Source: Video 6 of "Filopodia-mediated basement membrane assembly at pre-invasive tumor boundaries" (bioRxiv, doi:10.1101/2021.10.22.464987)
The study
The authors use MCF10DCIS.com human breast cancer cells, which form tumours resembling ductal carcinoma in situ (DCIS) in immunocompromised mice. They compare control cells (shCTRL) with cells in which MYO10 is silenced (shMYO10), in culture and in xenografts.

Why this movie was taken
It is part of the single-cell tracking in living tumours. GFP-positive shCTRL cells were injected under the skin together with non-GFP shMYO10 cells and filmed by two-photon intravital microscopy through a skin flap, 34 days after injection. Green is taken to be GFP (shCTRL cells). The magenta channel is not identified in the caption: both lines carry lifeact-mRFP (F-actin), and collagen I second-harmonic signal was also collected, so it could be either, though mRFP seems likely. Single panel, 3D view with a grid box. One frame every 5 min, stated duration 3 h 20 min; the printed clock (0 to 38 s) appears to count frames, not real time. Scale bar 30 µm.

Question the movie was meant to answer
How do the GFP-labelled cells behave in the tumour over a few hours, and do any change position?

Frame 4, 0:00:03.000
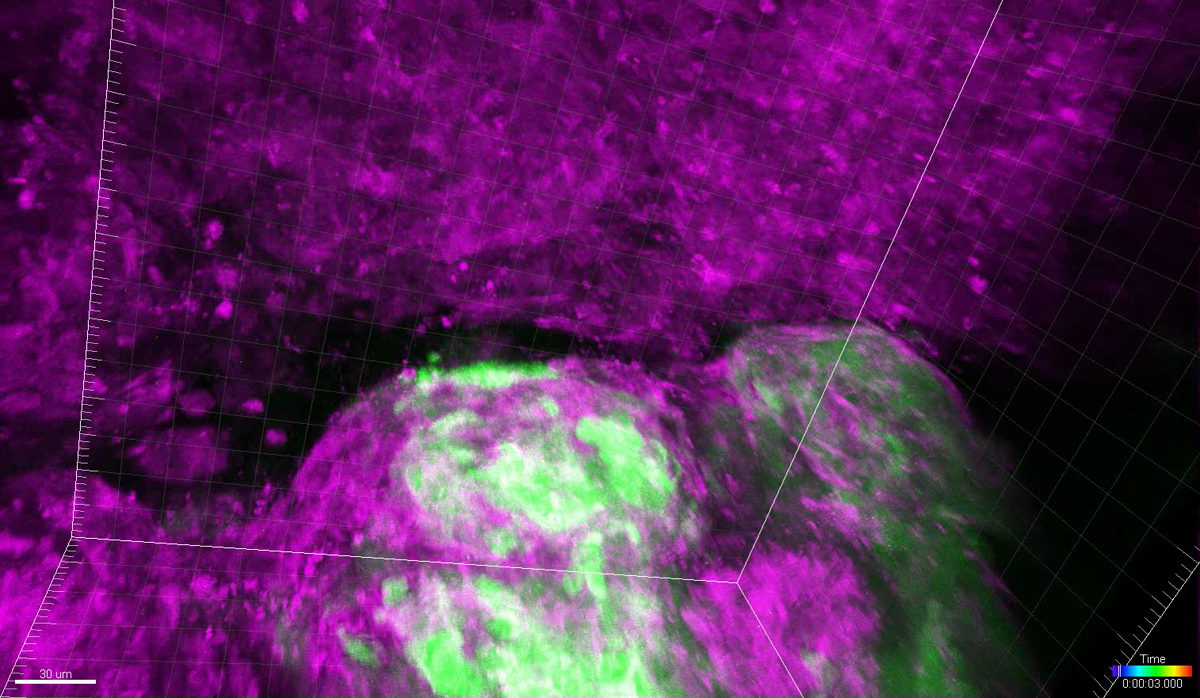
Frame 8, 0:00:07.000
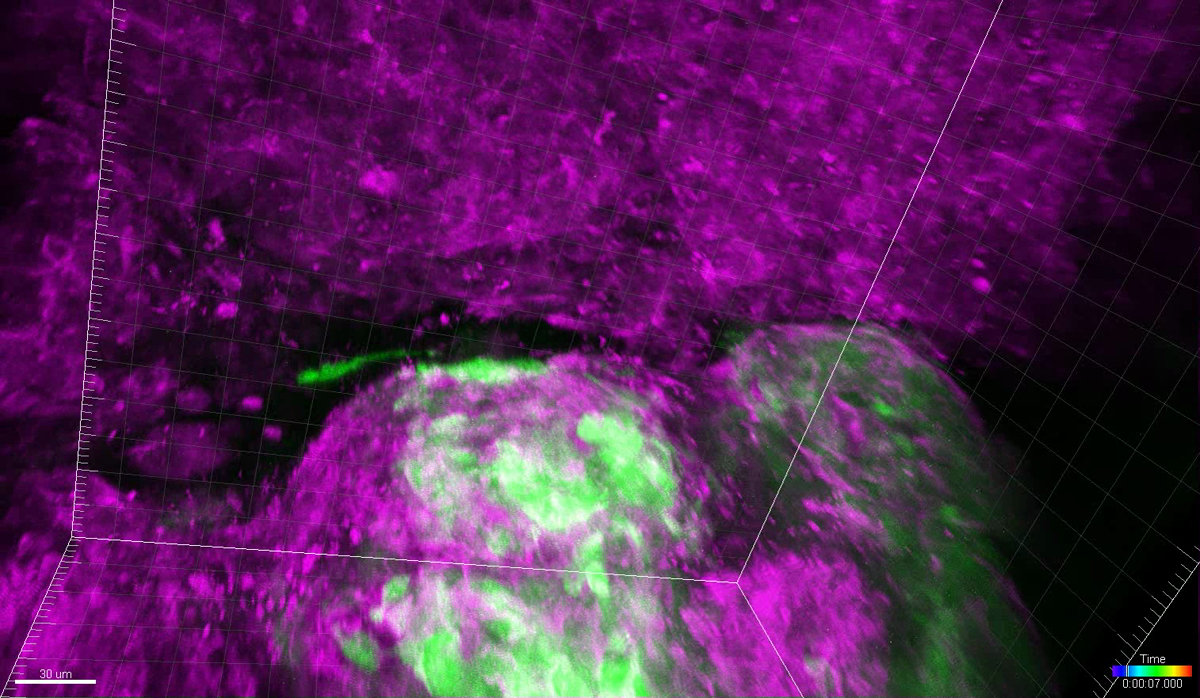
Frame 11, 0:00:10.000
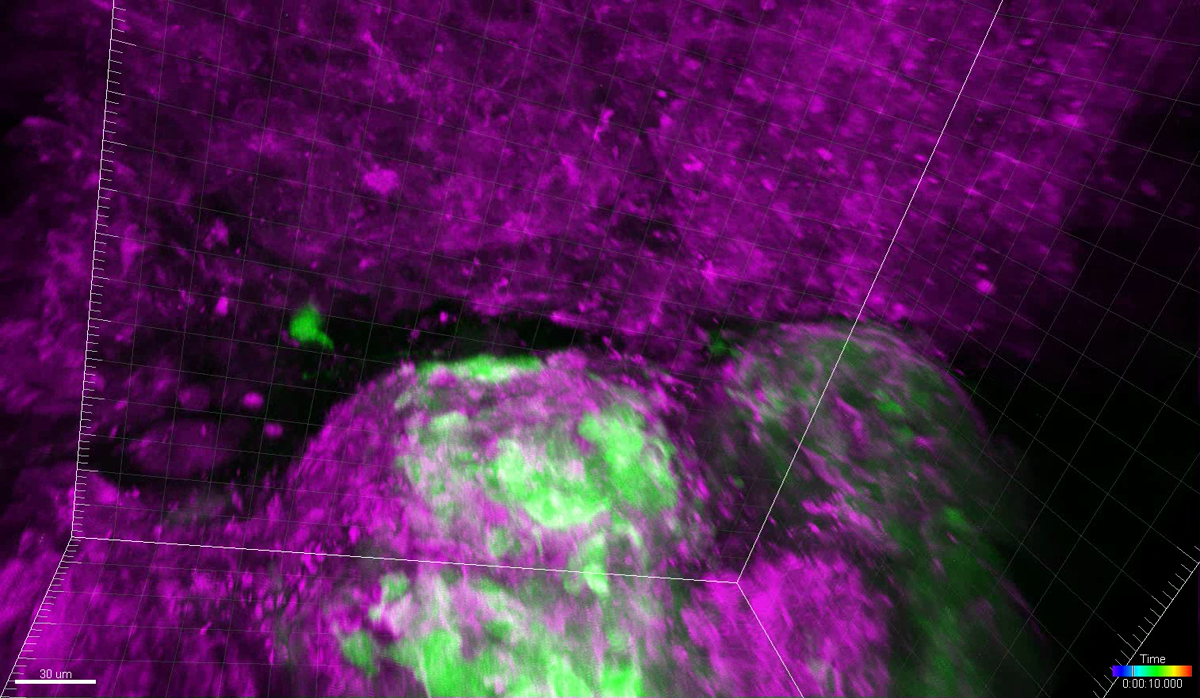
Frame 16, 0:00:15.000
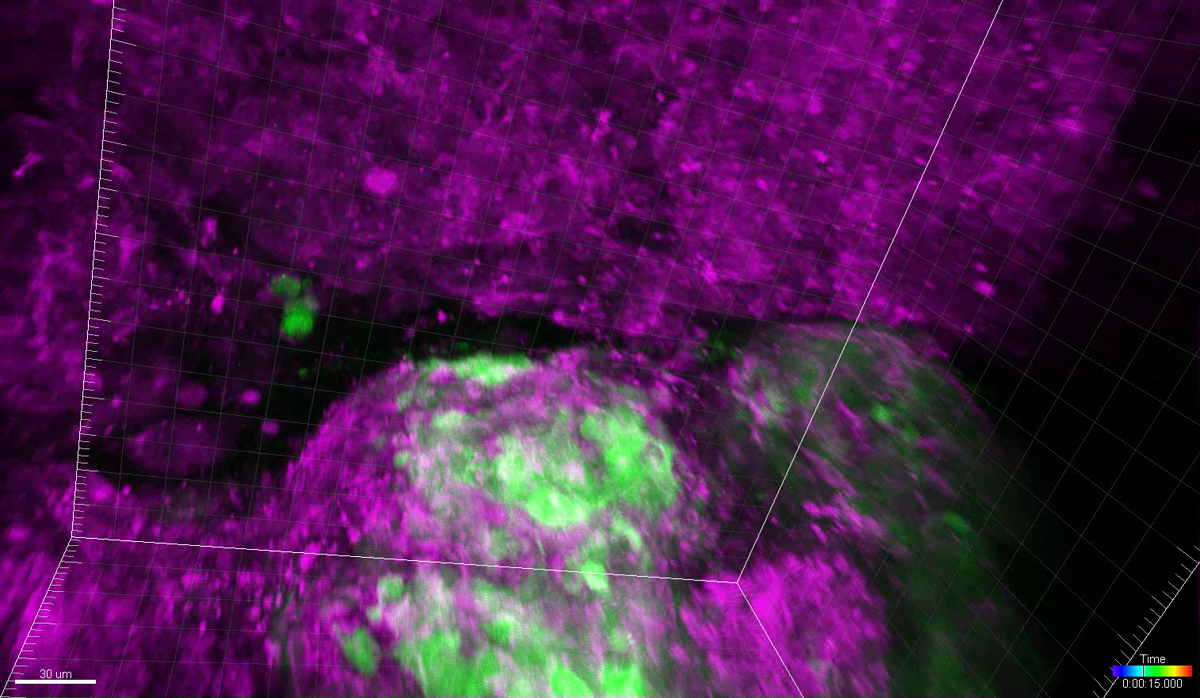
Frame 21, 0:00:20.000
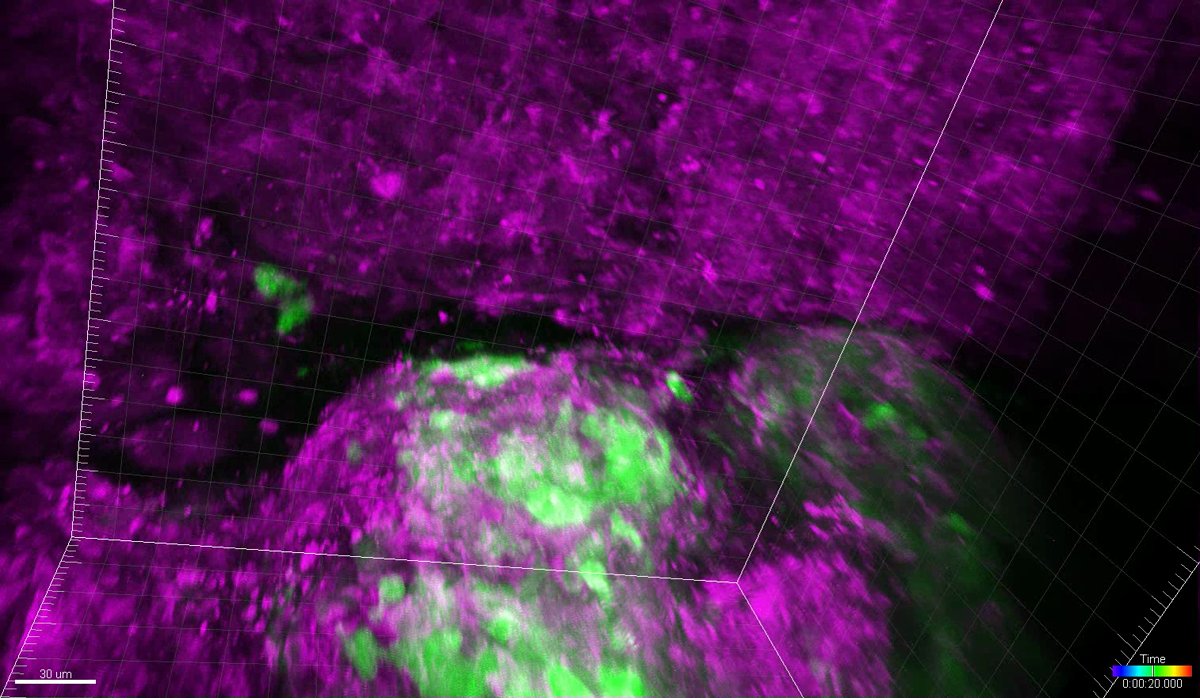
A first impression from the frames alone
The motile cell looks almost purely GFP-positive, while nest cells show GFP mixed with the second signal. Seen: during fast movement and compaction (frames 6-11) the mover has little visible second-channel signal. Much of the GFP domain in the nest shows both. A paler mixed rim appears on the mover from about frame 12, on the side away from the nest. Known from the background: both tumour lines carry lifeact-mRFP, though the channel is unconfirmed. Inference: if this channel is lifeact-mRFP, the mover should carry it. Its near absence could mean a host cell carrying GFP, loss of the lifeact reporter, or dim actin. The later rim could be actin at a new front or overlap with tissue behind. This is an internal identity test that the notes did not use.

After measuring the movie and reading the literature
Escaping green cell shows little red actin label
One green-labelled cell leaving a tumour nest shows almost none of the red actin label that all tumour cells are said to carry, but most other green objects outside the nest look the same in this movie, and the pale rim that appears later is only overlap with tissue along the line of sight.

The decisive test, a voxel-wise mRFP to GFP ratio in raw slices, cannot be run on this rendered movie. What follows concerns one mover in one movie.

A green cell emerges from the nest edge in frame 5, stretches along the dark gap, rounds up and moves outward. The first reader saw that it looks purely green although every tumour cell is said to carry a red actin reporter.

The first part is real. In frames 6-9 the cell is 99-125 units above background in green, with magenta changing by -1 to +2. Compared with the same pixels before arrival the largest rise measured is about 4 units. Its magenta is 10-16% of that of the GFP-negative nest flank. Compression does not explain it.

It is not special to this cell, however. A census of green objects outside the nest gave 24 track segments; 15 add little or no magenta, 5 add some and 4 add much. These are segments rather than cells, but the result points to something more general than one odd cell.

The contrast with the nest is uninformative. Nest magenta hardly depends on GFP, as a projection through packed tissue would give whether or not the green cells carry lifeact.

The third part fails. The pale rim from frame 12 has similar magenta before, during and after the cell's stay, with a decline shared by nearby tissue. It is overlap, not an actin front.

The paper labels the channel 'Lifeact-RFP (all cells)' and collected collagen signal separately. Fig. 2G shows what seems to be this escape, and the cell is plain green there. The text says nothing of it; motile cells were tracked by GFP. Figure header and video legend disagree on the partner line. Fig. 7 shows lifeact at tumour edges ex vivo, by another method.

The likeliest cause is ordinary: a tumour cell with lifeact too dim to show. The Methods describe no mRFP sort. Against this, such objects are rare in the shCTRL-GFP line: 2 of 66 observations in Video 3 and 0 of 31 in Video 4, with 0 of 15 for shMYO10-GFP in Video 3; only Video 5 has many, 23 of 212. Display scales differ. A general limit of rendering or detection is therefore a close rival. A host cell is possible but untested; uptake should bring mRFP as well, and no host marker was imaged. The nearest opened paper, PMC8093439, shows that macrophages can be seen by green autofluorescence in tumours.

What remains is a check on the method: in the paper's example escape, identity rests on GFP alone. Nothing here shows that other counted cells are misidentified.

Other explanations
1. General rendering or detection limit (about 33%). Cytosolic GFP is bright and a thin lifeact cortex in one cell may be faint under 925/960 nm excitation (weak for mRFP, established knowledge) and this display. For: 15 of 24 segments low, including ones in the right lobe. Against: 4 of 24 segments have dM/dG 0.44-0.82, magenta-only objects are visible in the gap, a 20-unit signal survives recompression. Lifeact protrusions are visible at shCTRL tumour edges ex vivo (Fig. 7C-E), though by spinning disk.
2. Host cell, green by autofluorescence or uptake of GFP (about 15%). For: no magenta, fast shape change; FAD signal marks macrophages in tumours (PMC8093439). Against: bright as much of the GFP nest; uptake should bring mRFP, which resists lysosomal acid better than GFP (established knowledge); dim green patches outside acini in Video 4 do carry some M (ratio 0.19-0.50). No host marker exists, so untested.
3. Magenta is collagen second harmonic (about 3%). Against: figure label, cell outlines in Videos 4-5 under the same label.
4. GFP bleed-through whitens the nest: rejected as full cause; the mover bounds it near M/G 0.12.
5. Pale rim as actin front: rejected.

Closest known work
Nearest opened: PMC8093439 (passages), FAD autofluorescence with mCherry used to segment macrophages in mouse tumours. Same: host cells can be green-channel bright in tumours. Differs: no GFP tumour cells, no escape.
PMC4358226 (passages): macrophages take up tumour-derived tdTomato particles. Same: tumour fluorescence in host cells. Differs: lymph node, red reporter, subcellular particles.
Not opened, abstract openings only: PMC6581778, LifeAct-GFP in migrating lymphocytes, F-actin rises at the leading edge; PMC4417590, silencing of a lentiviral GFP reporter.
What is left as new: only that one tracked escaping cell in this paper's example has no visible lifeact; cause open. The journal version of the source was not found.

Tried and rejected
Chroma loss hiding red: synthetic signal recovered. Mask bias: GFP-only masks agree. Fall in M under the mover at frames 10-16: drift or bleaching, since it stays low afterwards and nearby tissue falls too. Actin-rich rim: tissue overlap. Nest magenta as proof that its GFP cells carry lifeact: uninformative. Saturation: G at 250 or more in 0.75% of pixels; mover median G 103-158. Mover as unique among green objects: rejected, 15 of 24 segments alike. Could not be run: unprojected ratio, detector metadata, host marker.

